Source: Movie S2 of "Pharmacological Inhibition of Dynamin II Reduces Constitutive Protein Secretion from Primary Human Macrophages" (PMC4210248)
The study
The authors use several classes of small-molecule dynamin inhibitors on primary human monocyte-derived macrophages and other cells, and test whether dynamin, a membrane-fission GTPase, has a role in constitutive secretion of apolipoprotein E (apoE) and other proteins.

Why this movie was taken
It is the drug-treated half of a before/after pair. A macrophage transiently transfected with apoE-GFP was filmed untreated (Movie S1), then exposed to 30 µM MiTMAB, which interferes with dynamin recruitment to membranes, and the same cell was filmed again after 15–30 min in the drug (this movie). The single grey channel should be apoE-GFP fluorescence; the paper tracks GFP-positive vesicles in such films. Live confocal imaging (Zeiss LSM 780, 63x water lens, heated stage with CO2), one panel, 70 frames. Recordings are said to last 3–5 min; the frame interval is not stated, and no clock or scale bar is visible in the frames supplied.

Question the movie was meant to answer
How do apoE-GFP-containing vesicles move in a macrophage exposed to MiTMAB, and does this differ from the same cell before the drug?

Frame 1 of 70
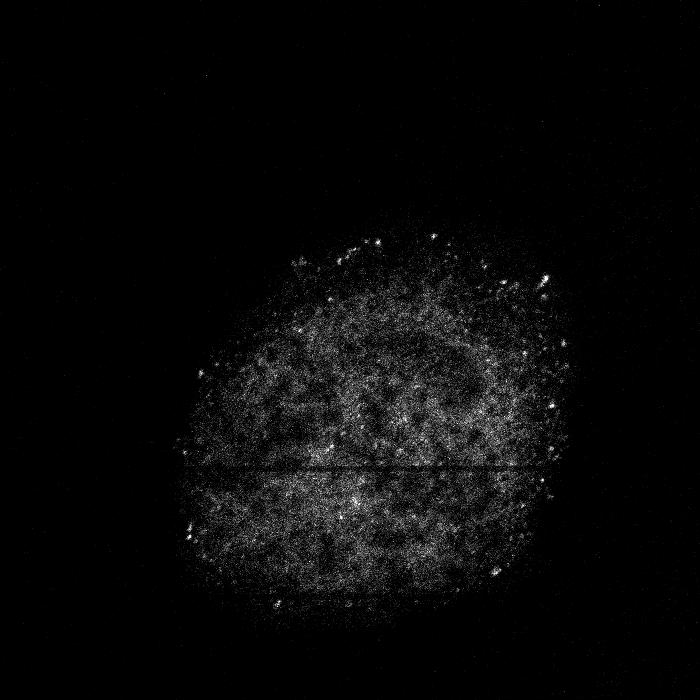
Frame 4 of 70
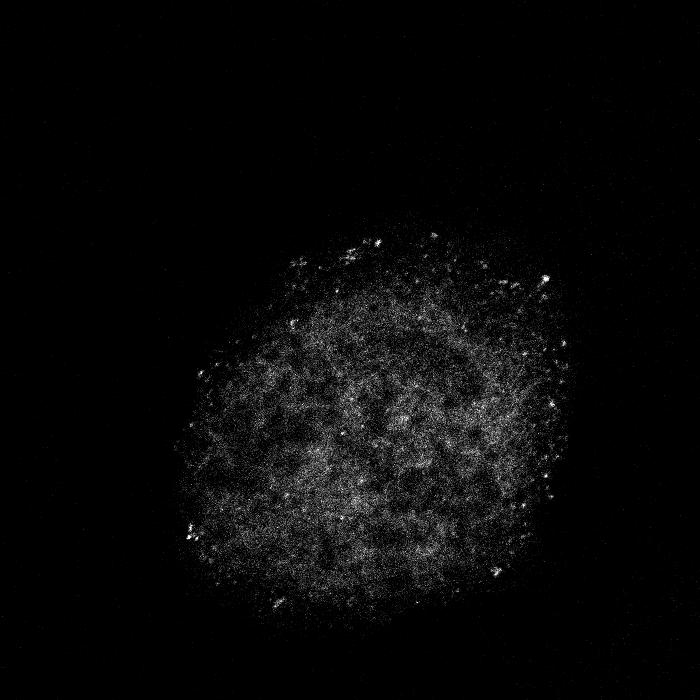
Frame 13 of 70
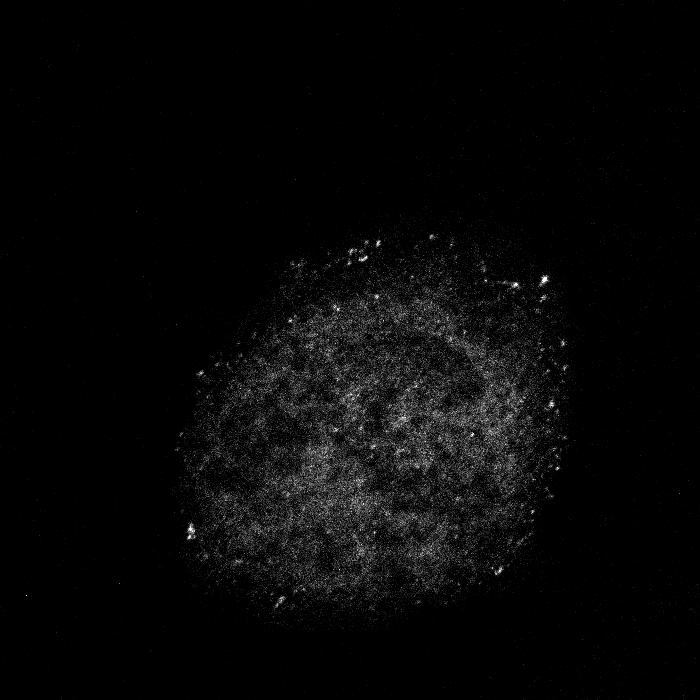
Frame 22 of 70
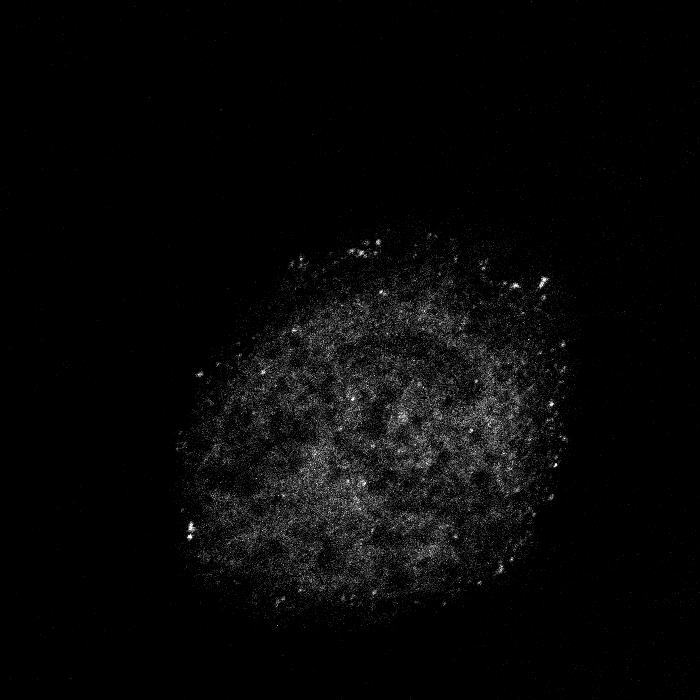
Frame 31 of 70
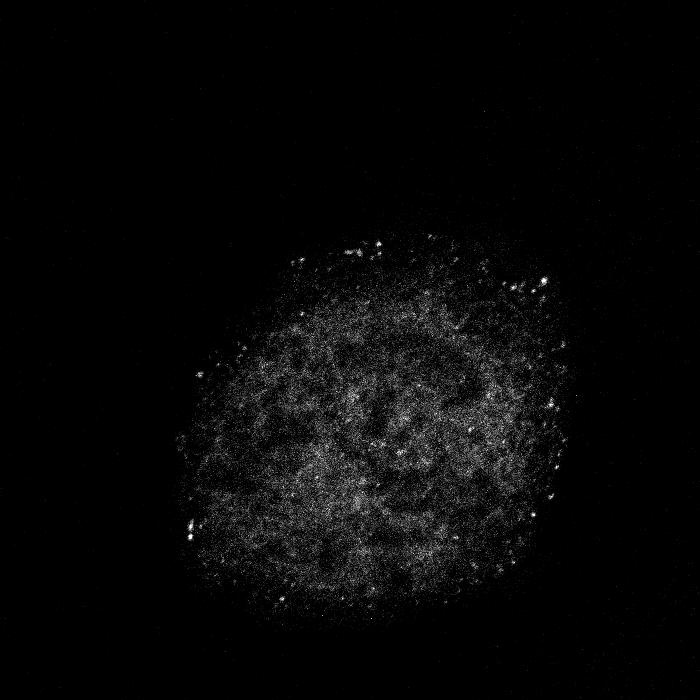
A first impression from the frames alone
Long residence of apoE-GFP in MiTMAB is mainly a property of the margin, not of all vesicles. Seen: several marginal puncta stay within about their own width for the whole film, while interior puncta flicker, step and reverse. Earlier comparison with Movie S1 (my notes, not these frames): about half of marginal puncta are found again ten frames later in the drug against about a fifth before, with no interior difference. Inference: a general block of motors or a poisoned cell should slow both populations. A margin-selective effect points to a late step such as docking, fusion, or stalled endocytic pits or recycling. Surface-bound apoE is another reading, since established work shows apoE binds heparan sulfate.

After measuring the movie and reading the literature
MiTMAB-treated macrophage holds apoE spots at rim
In the one filmed macrophage given the dynamin drug MiTMAB, bright apoE spots at the outermost edge stay in place far longer than before the drug while deeper spots do not, but a second cell given a different dynamin drug shows longer-lasting spots at every depth, and the cause is untested.

Limits first: there is one MiTMAB cell, one Dynole cell, no vehicle re-film, no stated frame interval and no surface or pit label. The tests that would assign a cause cannot be run on these files. Rim selectivity appears in 1 of 2 drug pairs.

What is seen in the MiTMAB cell is clear. A vesicle that reaches the edge before the drug is often gone, or moved, ten frames later. After the drug many remain. Six of six marginal spots chosen by eye could be located through all 70 frames with about a pixel of wander. Across the margin, 66% of detections are found again ten frames later, against 37% before; interior spots stay at 46% and 44%. By depth, the change sits in the outer 12 pixels, 0.39 to 0.75, and the bands from 24 pixels inward show little change. The interaction is +0.28 [0.12, 0.43], reflecting spatial variation within that cell only.

I first thought this selectivity was illusory, because static Golgi-like lumps might hide interior slowing. That failed: excluding lumps defined in the other half of each film left interior spots unchanged (0.34 to 0.30) and the margin still raised (0.30 to 0.51). Transplanted margin spots also kept their difference inside.

Several measurements cut against a purely marginal drug action. Interior texture, with spots masked, becomes more persistent (0.57 to 0.79 at forty frames), though texture may be ER and depends on focus. The cell edge is quieter in the drug film. The cell looks different and may lie in another plane. In the Dynole pair, spots persist longer at every depth, with interaction -0.04 [-0.16, 0.07]; that equality weakens after lump exclusion.

The first reader's premise, that puncta slowing is rim-selective here, is therefore supported for this cell. The step from there to docking, fusion, stalled pits or recycling is untested. Surface-bound apoE and a stilled cortex fit as well, and focus, shape or time on stage could contribute.

The paper already reports near-stationary vesicles and pooled speeds (Fig. 5C) but no split by position. Both drugs raise tubulin acetylation (Fig. 6), which alone does not explain their different depth patterns. Dynasore leaving immobile EGF endosomes at the HeLa periphery is the nearest outside case. What is left as new is narrow: retention confined to the rim in one cell. Re-filming vehicle, MiTMAB and Dynole cells in a fixed plane, with surface anti-GFP, would decide it.

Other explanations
1. Cell-wide slowing, with rim selectivity a sampling effect: about 20%. For: the paper's pooled speed drop; Dynole pair slows at every depth; MiTMAB interior texture is more persistent. Against: interior puncta survival is the same before and after at all lags (0.82/0.79 at lag 2, 0.31/0.32 at lag 40 for S2/S1), lump exclusion does not reveal slowing, transplant control works.

2. Different focal plane, cell shape or time on stage, not the drug: about 25%. For: S2 interior is mesh-like where S1 has a perinuclear ring, S2 outline is 112k against 126k px, S1 retracts and its focus settles; no vehicle re-film. Against: S1 margin rates are steady across thirds (0.36/0.33/0.37); S1 edge shift at lag 10 is only 1.1-1.6 px, below the 4 px tolerance, and the difference remains at 9 px (0.69 against 0.85).

3. Surface- or matrix-bound apoE at the rim (15%, inside the best explanation). For: fixed position and mostly kept brightness. Against: no label; apoE-heparan sulfate evidence is from other cells (abstract).

4. Shorter frame interval in S2: under 1%, counted in rival 2. Interval unstated, but interior survival curves coincide.

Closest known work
PMC4210248 (source, opened): same film; near-stationary vesicles and a pooled speed drop. Left as new: the retention of bright puncta in this one MiTMAB cell is confined to the outer rim.
PMC3091875 (passages opened), nearest outside paper: dynasore stops most EGF-endosome movement in HeLa and leaves endosomes at the periphery, reversibly. Same: immobile peripheral vesicles under a dynamin inhibitor. Differs: endocytic cargo, drug, cell; the passages give no margin/interior comparison.
PMC3734226 (passages opened): dynamin-2 disruption slows fusion-pore expansion and alters cortical actin in chromaffin cells; regulated secretion, residence not measured in the passages read.
PMC4396812 (passages opened): dynasore and Dyngo-4a affect ruffling and F-actin without dynamin; not MiTMAB.
PMC3142233 (abstract only): MiTMABs are cytotoxic to cancer cells.
PMC3699494 (abstract only): apoE binds heparan sulfate, shown through hepatitis C virus attachment.

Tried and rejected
- My own first reading (general slowing masked by static Golgi-like lumps): failed the cross-validated exclusion. Same-film exclusion had hinted at it (interior 0.22 to 0.31), but that mask is circular.
- Against a clean Dynole contrast: after lump exclusion Dynole margin is 0.24 to 0.41 [0.08,0.25] and interior 0.20 to 0.27 [0.00,0.14]. The intervals overlap and the mask may remove truly stalled vesicles, but 'equal' slowing is less secure.
- Against margin-wide wording: the 24-36 px band does not change.
- Mid zone: z>8 corrected 0.24 to 0.31; z>12 0.32 to 0.69, but only 37 detections.
- Drift, duplicates, bleaching, chance, brightness, a few sites, assay blindness, frame interval: tested, none suffices.
- First edge test was noisy; the cleaner one shows S1 edge moves more.
- Tracks: margin median step 1.41 to 1.00 px, tracks of at least 60 frames 2 to 21; interior step 1.41 in both. Linking ambiguous, support only. S4's mid zone and margin also slow (step 2.24 to 1.41).
- Transient-spot displacement: no useful speed result; a check gave no output.

